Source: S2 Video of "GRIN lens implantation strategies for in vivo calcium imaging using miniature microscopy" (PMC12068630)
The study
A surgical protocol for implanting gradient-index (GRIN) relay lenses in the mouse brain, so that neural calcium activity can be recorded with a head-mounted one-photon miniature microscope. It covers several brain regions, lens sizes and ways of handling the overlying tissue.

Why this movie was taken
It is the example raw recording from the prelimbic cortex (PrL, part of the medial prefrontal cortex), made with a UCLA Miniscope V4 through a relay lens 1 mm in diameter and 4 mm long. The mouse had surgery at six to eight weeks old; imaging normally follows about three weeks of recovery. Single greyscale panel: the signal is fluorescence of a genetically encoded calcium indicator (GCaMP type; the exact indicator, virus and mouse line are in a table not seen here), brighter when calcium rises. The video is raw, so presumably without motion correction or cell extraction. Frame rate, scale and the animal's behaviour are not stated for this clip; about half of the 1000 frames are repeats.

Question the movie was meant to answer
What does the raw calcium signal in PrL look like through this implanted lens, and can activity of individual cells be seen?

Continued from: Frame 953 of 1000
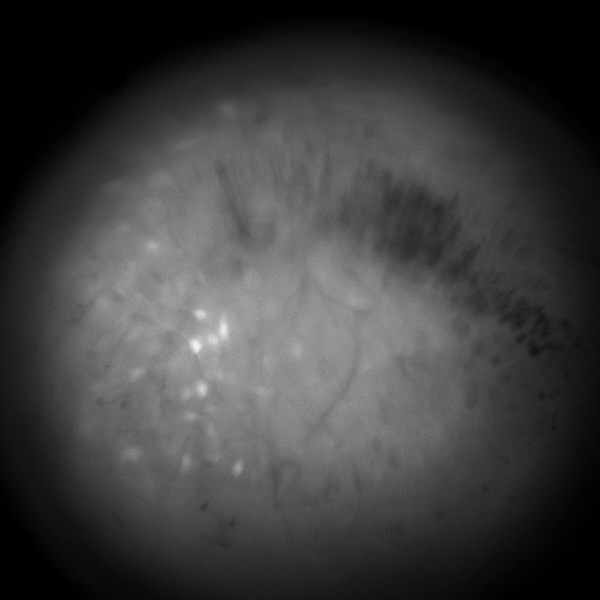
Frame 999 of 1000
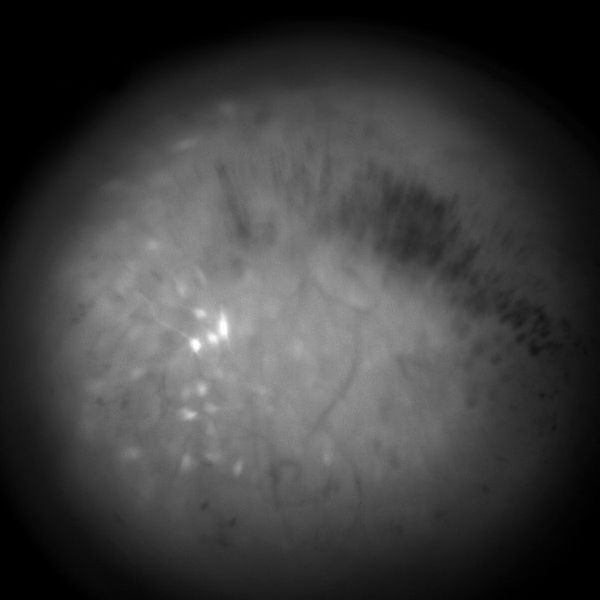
Calcium rises in three adjacent prelimbic neurons at once, closing the clip with the strongest joint activity in this part of the cluster. The spindle-shaped cell reverses its fade from about frame 957 and keeps brightening, its tapered ends filling too. The small soma beside it grows by frames 968–976 into a distinct body with its own outline, so scattered light alone is an unlikely explanation. The long-process soma stays bright while its neurite becomes traceable much farther, probably as continued spiking loads it with calcium. The brightest somata reach the camera's limit, so their true peaks may be higher.

Other cells start within a few frames of one another near frame 953: a soma in the lower cluster, the short-process soma below it, a thin streak in the upper cluster and a cell near the lower vessels. Several of these also rose together with the long-process cell around frame 815. The same set being recruited twice, including cells too far apart for scattered light, suggests shared input, though it cannot prove it. Meanwhile a bright soma above the lower-cluster cell fades, and a small cell beside the curved vessel brightens only briefly around frames 976–984. Recruitment thus stays selective, with single cells resolvable to the end.

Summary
Prelimbic neurons admit calcium when they spike; the sensor binds it and brightens, then dims slowly as the cell clears calcium and the sensor unbinds. Over 1000 frames, sparse and shifting subsets of cells were active, mostly in one cluster, with ramps of tens of frames and a typical half-decay near 90 frames in the strongest cells. The wedge-shaped soma faded early, climbed from frame 103 to 165 and then declined for the rest of the clip; the later rises near 447 and 721 belong to a small neuron overlapping its tapered end. The long-process neuron brightened around frames 79, 255, 559, 885 and 953–999, with its neurite. A compact soma was active early and again near 610, whereas the spindle-shaped cell overlapping it rose by 311, surged near 900 and rose again by 999. Other cells had turns between, such as the curved-vessel soma (655) and the outer-edge soma (721–803). The clip closed with spindle, small neighbouring and long-process somata bright together. Repeated recovery argues against permanent calcium overload in these cells. Spikes, cell types and the inputs driving activity were not seen directly, and without a frame rate the kinetics cannot be given in seconds.

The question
Individual cell activity can be seen, and for the sharper cells the movie answers this clearly. Raw PrL signal appears as slow, mostly asynchronous brightening of separate somata, a few with neurites, over a strong diffuse glow. Frames 447, 657, 803 and 999 show different active subsets while vessels stay in place; frame 447 separates three adjacent somata, and neighbours changed in opposite directions in frames 825–847. Tissue movement stayed within a small fraction of a soma width, so it rarely confuses the reading (frame 723 is one case). Overlap is the larger limit: two apparent single cells, the wedge and the spindle, each share their place with a second neuron that only its different timing reveals. The answer is only partial for the blurred cells. The movie cannot show how many cells are recoverable, single-spike sensitivity, cell type or any link to behaviour.

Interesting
1. The long-process soma, two lower-cluster somata and a thin streak above started to rise close together around frame 815 and again around 943–955. In all, six of the nine sources starting in the second wave had started in the first. Neither wave is larger than chance would allow, but so much shared membership is unlikely by chance, so these cells may share input. Confidence is moderate, since there are only two waves and the test was made after seeing them. Longer recordings with source extraction and behaviour, tested against time-shuffled traces, would help.

2. The long-process neurite lost about two thirds of its gain by frame 613 while its soma lost about a quarter, and it also faded first after the peaks near frames 79 and 255, yet both rose together. Faster clearance in thin neurites could explain this; slower GCaMP6s kinetics in somata than in dendrites are reported in visual cortex [PMC6974354]. Confidence is good for the lag and moderate for the cause. Two-photon imaging of soma and neurite, with a calcium-insensitive dye, could test it.

3. Active cells stayed concentrated on one side of the field: of the 40 strongest, about 83% lay in one half, against about 58% in the same study's infralimbic clip. This could reflect a cortical layer, patchy sensor expression, lens tilt or tissue damage near the dark band. The pattern is clear but its cause is unknown. Histology of the lens track, with sensor, neuronal and glial staining, plus refocusing the Miniscope, would separate these.

